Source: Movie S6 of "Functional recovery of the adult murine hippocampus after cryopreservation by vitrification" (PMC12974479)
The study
The authors load brain slices from adult C57BL/6J mice (horizontal, 350 µm thick, containing the hippocampus) with stepwise increasing cryoprotectant solution V3 (dimethyl sulfoxide, ethylene glycol, formamide and polyvinylpyrrolidone), cool them to cryogenic temperature, rewarm them, and test the tissue afterwards.

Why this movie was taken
It belongs to a series in which the final V3 concentration and the speed of rewarming are varied. Here one slice loaded with 56% w/v V3 is rewarmed slowly. It lies on a polyester mesh (mesh size 74 µm, the only scale given) and is covered with isopentane at -160 °C. Single stereomicroscope view, lit from behind; no stain or fluorescent marker is described. The authors read glass-like (vitreous) tissue as transparent and crystallized (icy) tissue as dull and opaque. No clock, frame interval or temperature readout is given.

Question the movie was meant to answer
At this V3 concentration, is there visible ice in the slice after cooling, and does its appearance change during slow rewarming?

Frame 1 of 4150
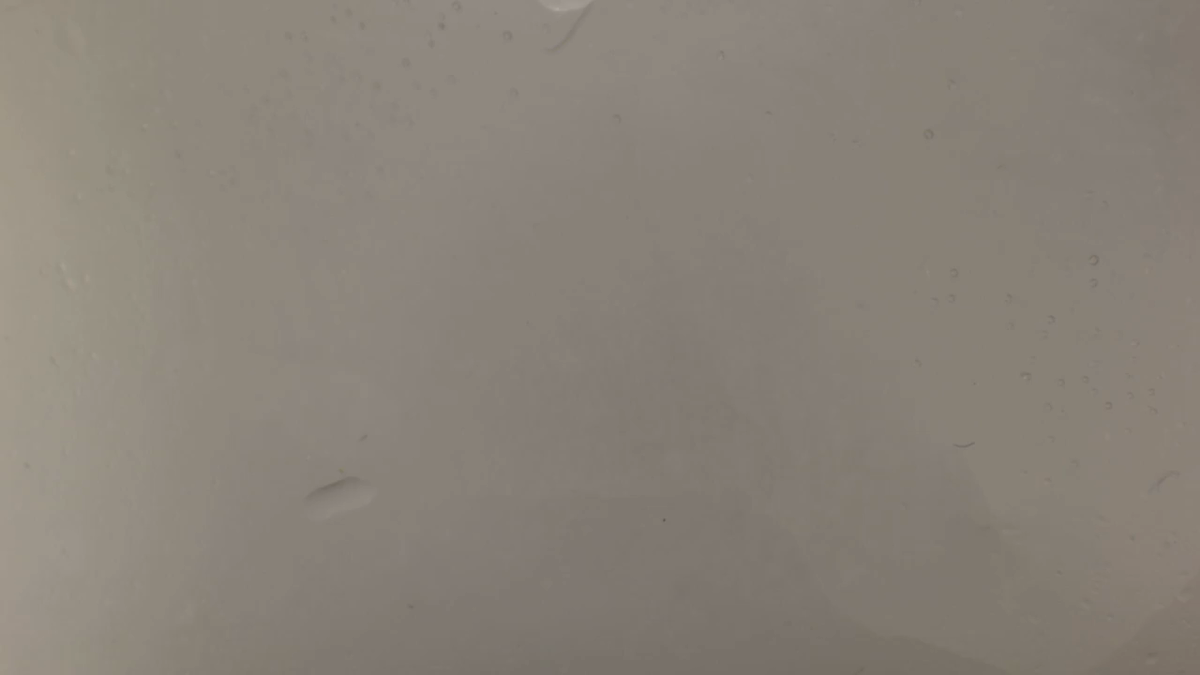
The system is a 350 µm slice of adult mouse brain containing the hippocampus: layers of densely packed neuron bodies, a felt of dendrites, axons, synapses and glia, and myelinated tracts, all bathed in narrow extracellular spaces. Normally ion pumps and water-permeable membranes hold cell volume and salt gradients steady, and most of the tissue is water. If that water freezes, crystals can pierce membranes and draw water out of cells as the remaining solutes concentrate. V3 is meant to prevent this: its small solutes enter cells and replace part of the water, while the polymer stays largely outside, so that on cooling the liquid becomes too viscous to crystallize and sets as a glass. Slow rewarming is the harder test, because the tissue lingers in the range where molecules regain mobility and ice can nucleate or grow before everything melts.

At this moment the slice cannot be identified. I see neither an anatomical outline nor the 74 µm mesh, only a nearly featureless backlit field with scattered specks and small bubble-like marks. Probably the sample has not yet been brought into view; since the mesh is missing too, this clarity cannot be read as vitrified tissue. The ice question remains open.

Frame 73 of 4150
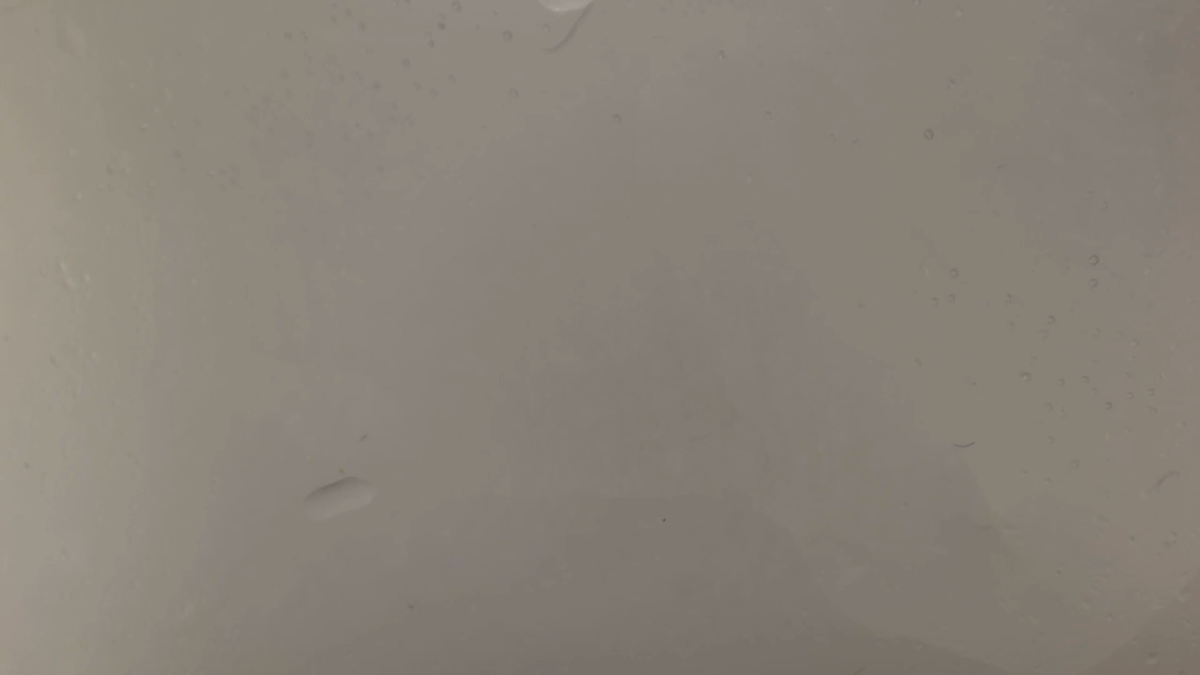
The brain tissue still gives no evidence about its state, because neither the slice nor its mesh can be made out and nothing in the field changes beyond flicker. No layered hippocampal outline or opaque patch of tissue appears, so I can call the slice neither glassy nor icy. The specks and bubble-like marks keep their positions throughout, so they probably sit on a fixed surface such as the dish; they are not crystals growing in tissue, which would be expected to enlarge or spread.

This stretch is best taken as the empty backlit background against which the slice's transparency can later be judged. A slice so clear that it vanishes is an alternative, but it would not explain the missing mesh.

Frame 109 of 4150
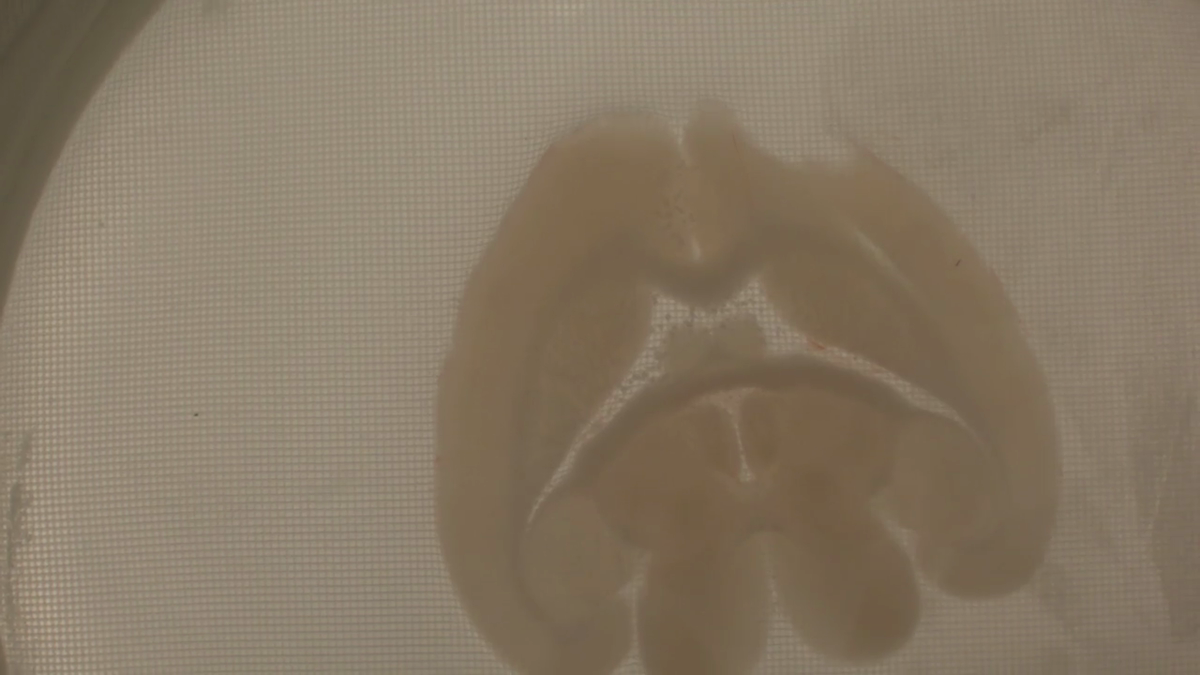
The brain slice is now in view on its mesh, and it looks mostly translucent, as V3-loaded tissue held largely as a glass would. The midline, the cortex curving around both sides, the open ventricles and the paired midbrain lobes behind the thalamus can all be recognised, which confirms that the earlier clear field was simply empty.

It is not entirely clear, however. Small dark spots are scattered beside the midline of the frontal cortex, in the ventricular space and along its edges. They are probably isolated ice grains formed during cooling: a 55% slice of the same series, which its authors describe as partly crystallized on cooling, carries many more spots of this kind, whereas the 59% and 65% slices show none like them. Bubbles or debris remain possible.

The arched bands bordering the ventricles, probably callosal and fimbrial white matter, look darker than the grey matter. Myelin's stacked lipid membranes scatter light even in unfrozen brain, so this contrast need not mean ice. No temperature is shown, and ice too small to scatter light would be missed. The brightness shifts came with placement and focusing, so this is the baseline for rewarming.

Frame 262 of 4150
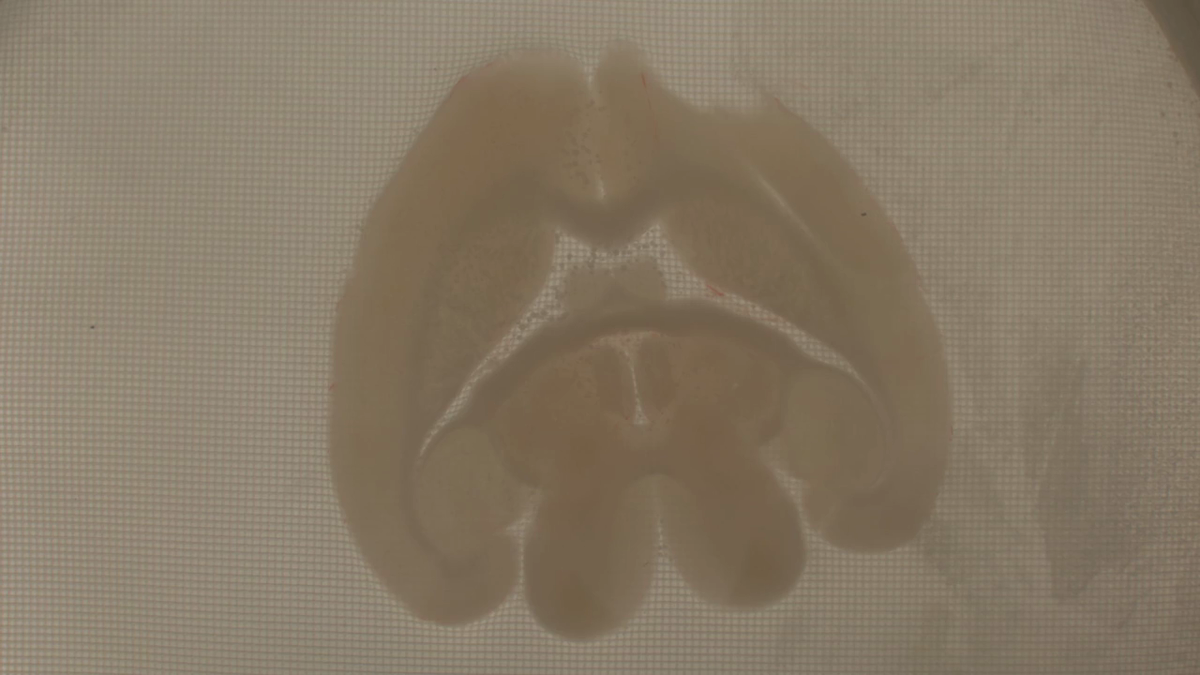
The brain tissue holds its state: after the dish was repositioned early in this stretch, no part of the slice clouds, clears, cracks or changes shape. The dark spots beside the frontal midline and in the ventricles also keep their places and sizes, most of them no wider than one mesh opening. If they are ice grains, they are not growing, as expected in a cold glass whose water molecules are almost immobile; the stretch may also be too short for a visible change.

The whole slice can now be read. The striatum beside the ventricles is faintly mottled, probably by myelinated fibre bundles crossing it, and the rounded hippocampal regions behind are paler than the fibre-rich arch in front of them. The midbrain lobes end in darker, sharply bordered patches. These broader differences follow the anatomy and match on both sides, as normal scattering would. One qualification to my earlier "translucent": the mesh is sharp in the ventricles but hardly resolvable through the tissue, so the slice still scatters appreciable light, and very fine ice cannot be excluded.

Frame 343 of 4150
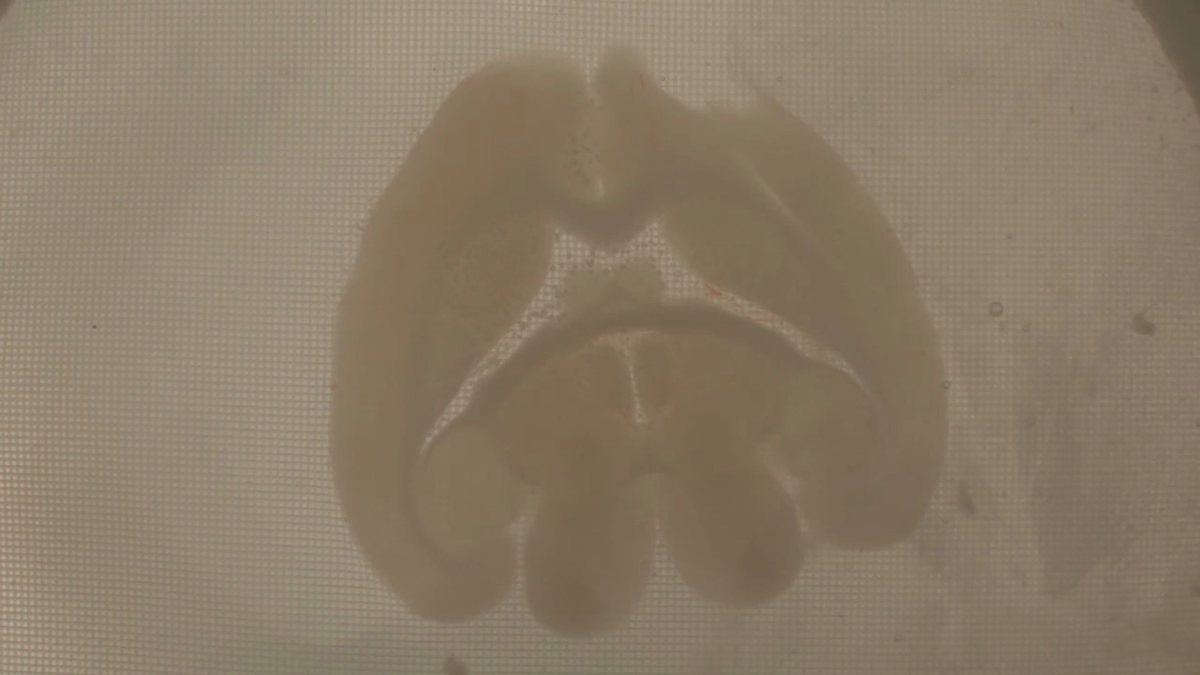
The brain tissue comes through this stretch without spreading ice. An out-of-focus tool passes over the slice, and afterwards the cortex, ventricles, fibre arches and midbrain lobes keep their outlines and positions, with no opaque patch, front or crack. A dark speck on the lateral cortex has gone, so it was loose debris; new debris and a ring-like bubble lie beside the slice. Liquid therefore probably flowed across it, possibly the cold isopentane, which does not mix with water and so would exchange heat without diluting the V3.

The spots beside the frontal midline and in the ventricles stay where they were, which places them in or fixed to the slice rather than loose on top. If they are ice, the slice was already cold before this liquid arrived, and the cold bath did not make more ice.

The striatal mottling and thalamic borders look softer, but the background has also become uneven, so haze or the liquid layer explains this better than ice in the tissue. Rewarming cannot be assumed to have begun.

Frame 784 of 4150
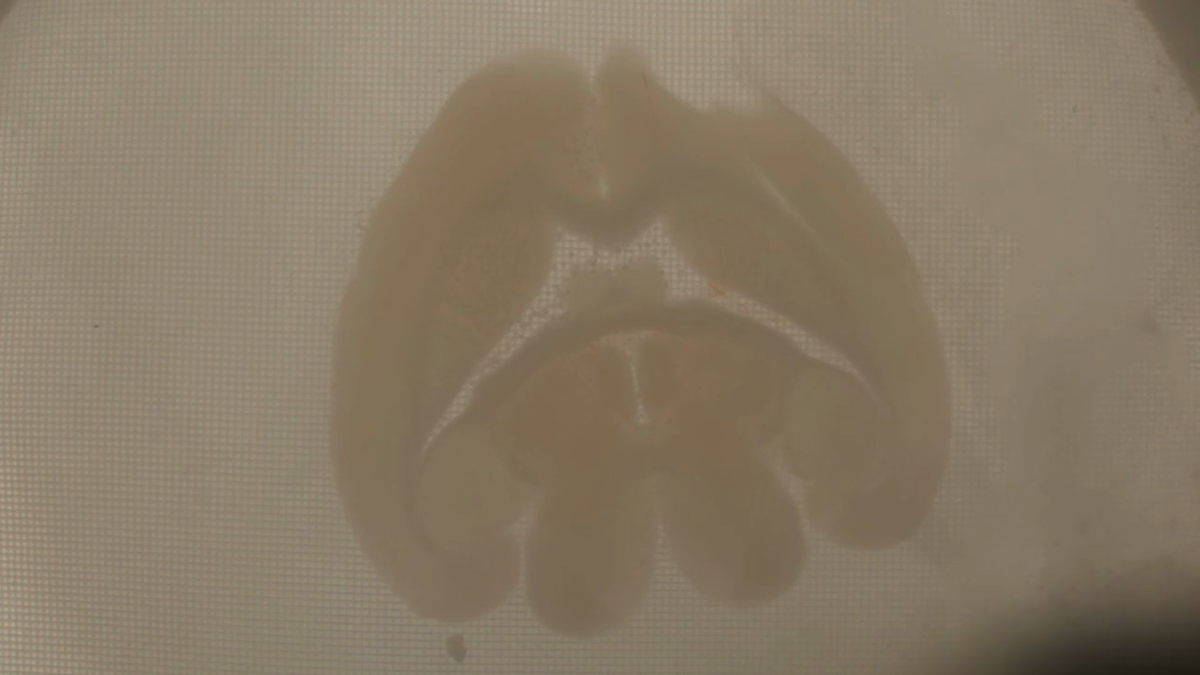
The brain tissue shows no spread of ice. The cortex, ventricles, fibre arches and midbrain lobes keep their outlines, with no dull patch, front or crack, and the spots beside the frontal midline and in the ventricles stay in place, only fainter through the haze. The striatal mottling and the darker strips beside the thalamic midline read more clearly than before, so their earlier softening was not lasting clouding of the tissue.

What does change lies outside the slice: a grey haze beside the posterior cortex gradually widens and blurs the mesh, while the bubble disappears and the debris fades. Its boundary ignores the anatomy and the tissue does not cloud with it. It is probably frost or condensation from room moisture on cold surfaces, or moisture suspended in the isopentane. Freezing of leftover solution on the mesh is less likely but possible.

If it is frost, the set-up is cold, and the unchanged slice fits a glass holding a few static ice grains, though finer ice would still be missed. A dark, blurred object entering at the end suggests more handling, so the start of rewarming remains uncertain.

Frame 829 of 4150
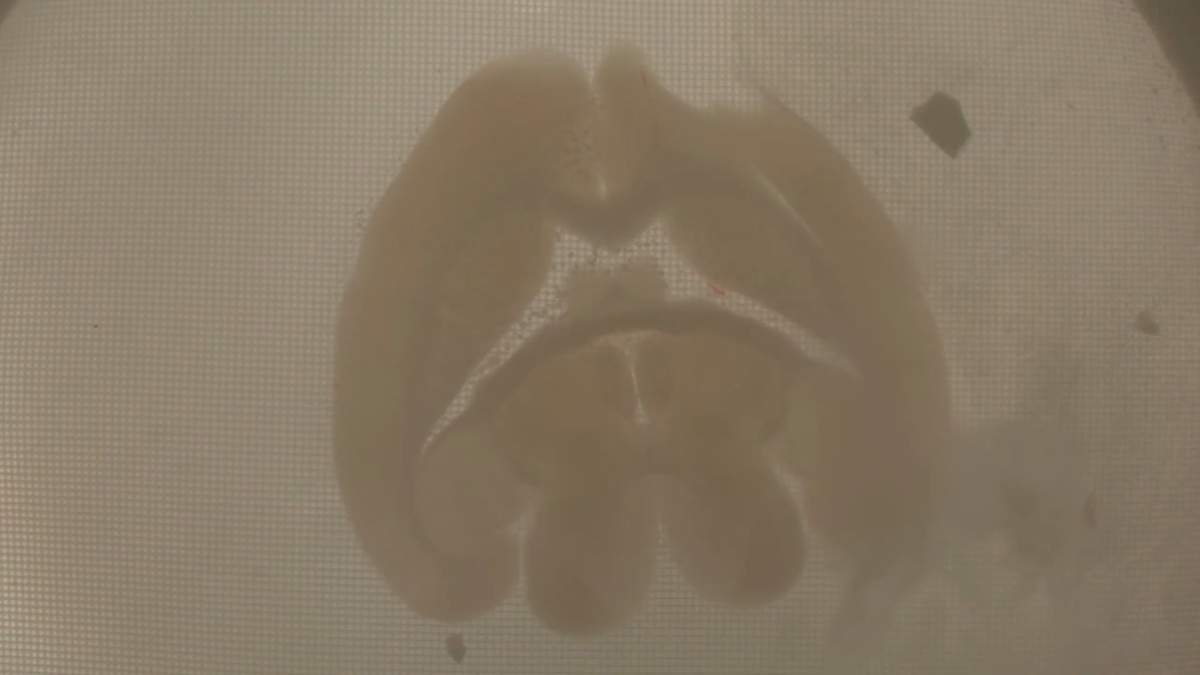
The brain tissue still gains no ice. A blurred, tube-like tool sweeps back and forth above the slice, and afterwards the cortex, ventricles, fibre arches and midbrain lobes keep their outlines, with no crack or opaque front.

What moves is the haze. The mesh beside the lateral cortex becomes sharp again, while a wispy cloud gathers around the posterior cortex of the same side. There it blurs the cortical edge and hides the hippocampal curve, but it runs on past the tissue over bare mesh, so it lies above the slice. Because it can be pushed around, it is probably fine frost suspended in or floating on the isopentane, which argues against my earlier alternative of solution freezing on the mesh.

A sharp-cornered flake left beside the cortex looks like a rigid solid, perhaps frost or frozen solution. Cold liquid stirred over the slice would keep it glassy, but the clouded hippocampal region cannot be judged for now, and nothing shows that rewarming has begun.

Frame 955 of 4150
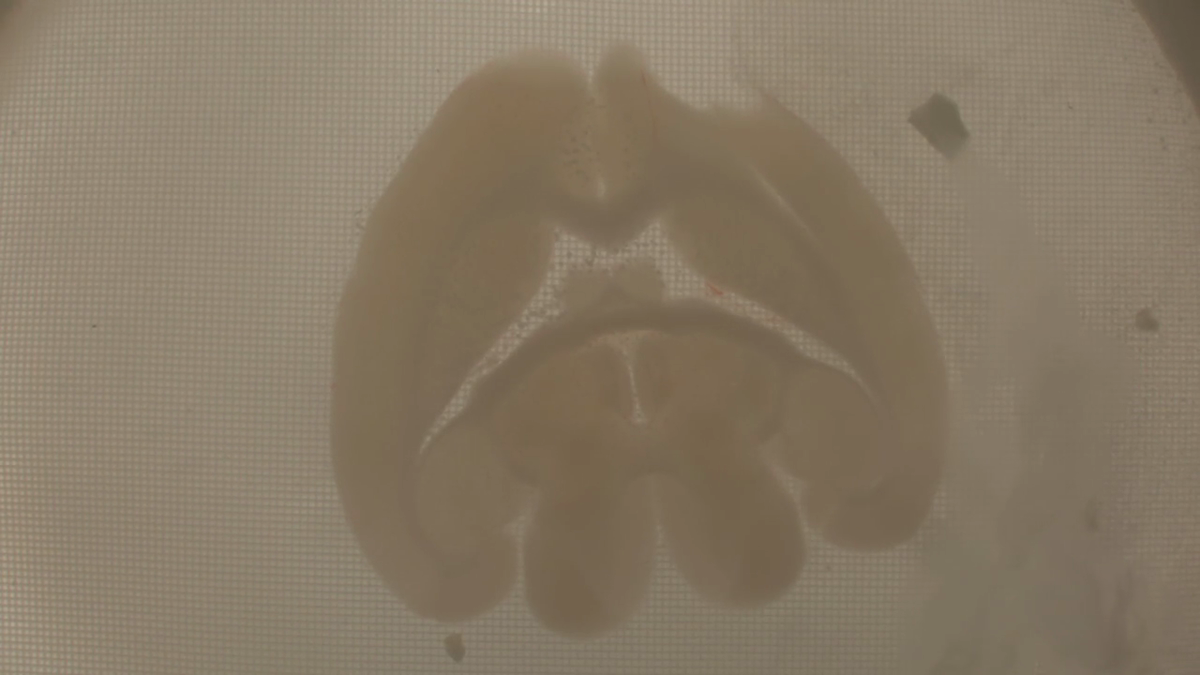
The hippocampal region that could not be judged before is now readable, and it shows no opaque patch of ice. Early in this stretch the cloud slides off the posterior cortex, and the cortical edge, the curved hippocampal border and the tip of the ventricle reappear, closely matching the opposite side. Ice inside the tissue would have stayed with the anatomy, so this rapid, complete recovery confirms that the clouding lay above the slice.

The cloud then lingers over the bare mesh beside the cortex, slowly changing shape with no tool in view. That fits fine frost carried by residual or convective currents in the isopentane.

The rest of the slice keeps its outlines and normal white-matter contrast, and the spots at the frontal midline and in the ventricles become distinct again as the haze thins, neither larger nor more numerous than before. If the bath is still cold, a glass enclosing a few ice grains would look like this. The sharp-cornered flake looks slightly paler, but that alone cannot show that warming has begun.

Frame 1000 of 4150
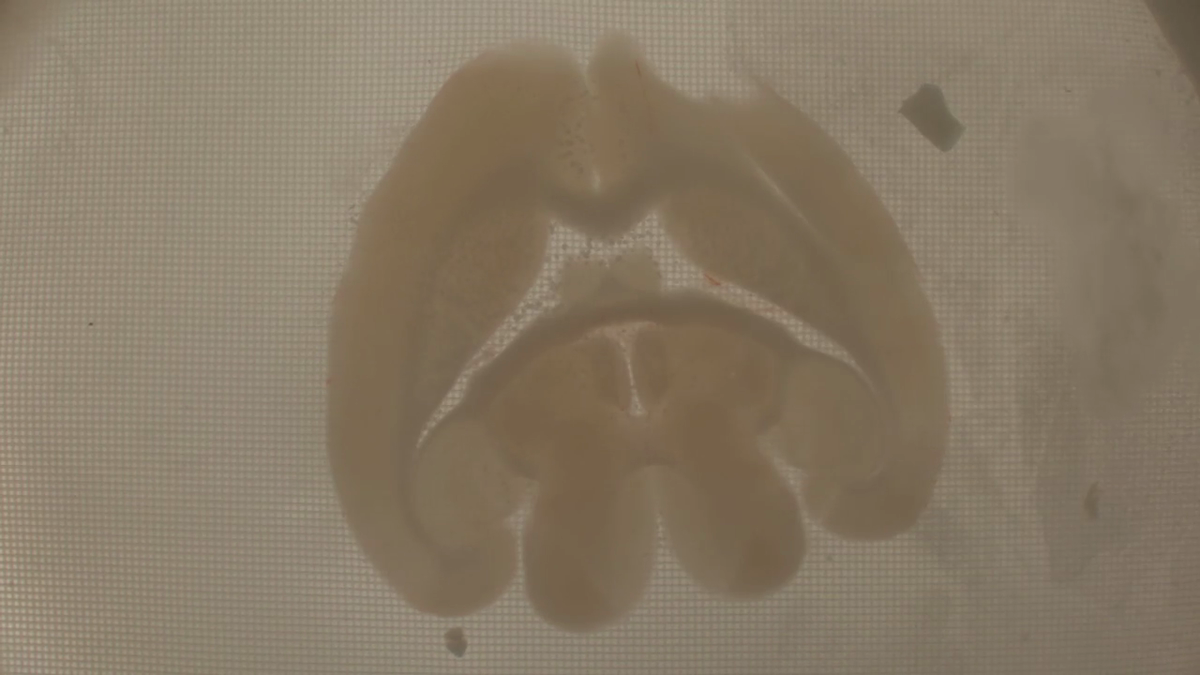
The brain slice shows no new ice; its anatomy becomes easier to read because the view above it clears. As a blurred tool with a beaded surface passes over, the cloud is pushed away from the lateral cortex, and a small piece of debris beside the slice moves as well, so the surrounding liquid was probably stirred. Afterwards the striatal mottling, the fibre arches, the thalamic borders and the curved hippocampal edges all stand out more, as do the small spots beside the frontal midline and in the ventricles.

The thalamus and midbrain look somewhat darker, which could suggest clouding. But their borders sharpen on both sides at once, along with the mesh, and this happens abruptly during the handling. Crystal growth would more likely blur fine structure, so a lifted veil of haze, perhaps with a camera adjustment, explains it better.

The sharp-cornered flake is dark again, so its earlier paleness was probably haze rather than melting. The tissue between the spots is compatible with a glass, but fine ice is not excluded, and nothing shows that rewarming has begun.

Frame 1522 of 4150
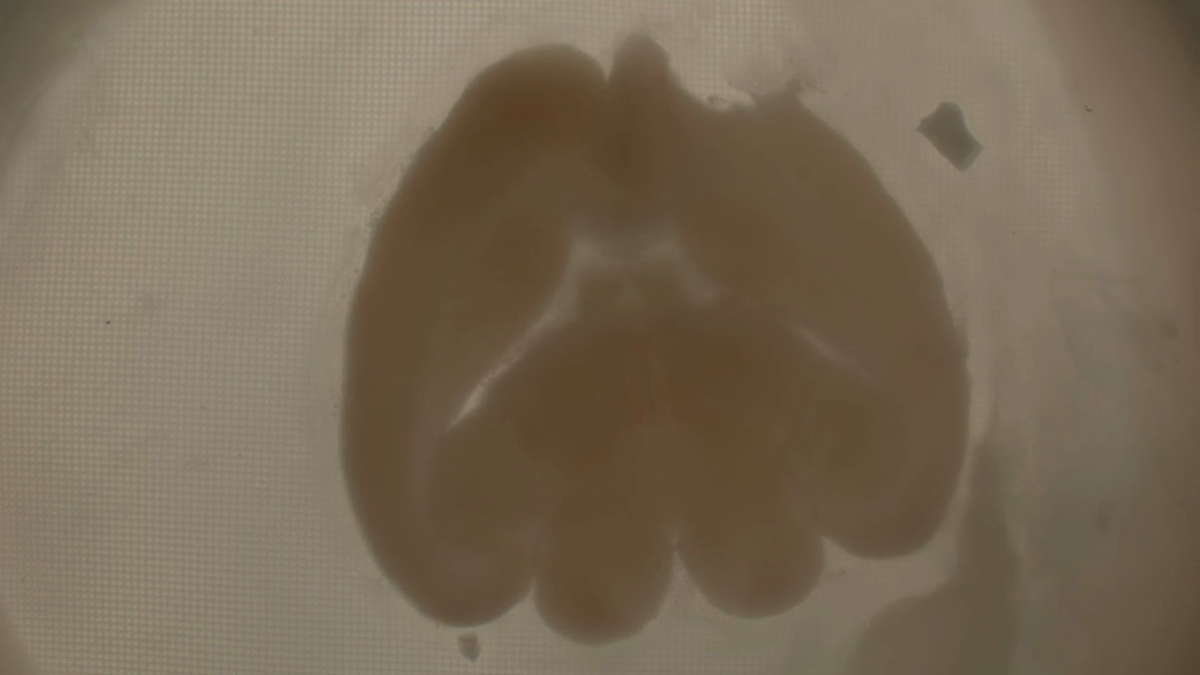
The tissue is now turning opaque, most likely because ice is growing through it as it warms; in other vitrified tissue slices too, transparency marks the ice-free state and opacity the frozen one [PMC12821208]. The lateral and posterior cortex of one hemisphere cloud first, then its hippocampus, frontal cortex and striatum, then the thalamus, and last the cortex of the other hemisphere, ending frontally, about 190 frames behind. The bath beside the leading hemisphere stays bright, so dimmer lighting cannot explain it. Fibre tracts that were darker than grey matter become indistinct or paler, so this is new scattering, probably stronger in water-rich grey matter than in myelin.

The clouding starts in lateral cortex, away from most of the earlier spots, and swallows them as it passes. They were therefore not its main seeds; many smaller nuclei formed during cooling, with one side warming first, fit better. The mesh in the ventricles is lost together with the neighbouring tissue, so the solution there is probably freezing too. Over bare mesh beside the lagging posterior cortex a grey patch with a fixed, rounded edge also spreads, perhaps leftover solution freezing or settled frost.

This fits a mostly glassy slice failing on rewarming. Freezing during continued cooling is less likely, but no temperature excludes it. Cell damage cannot be seen here.

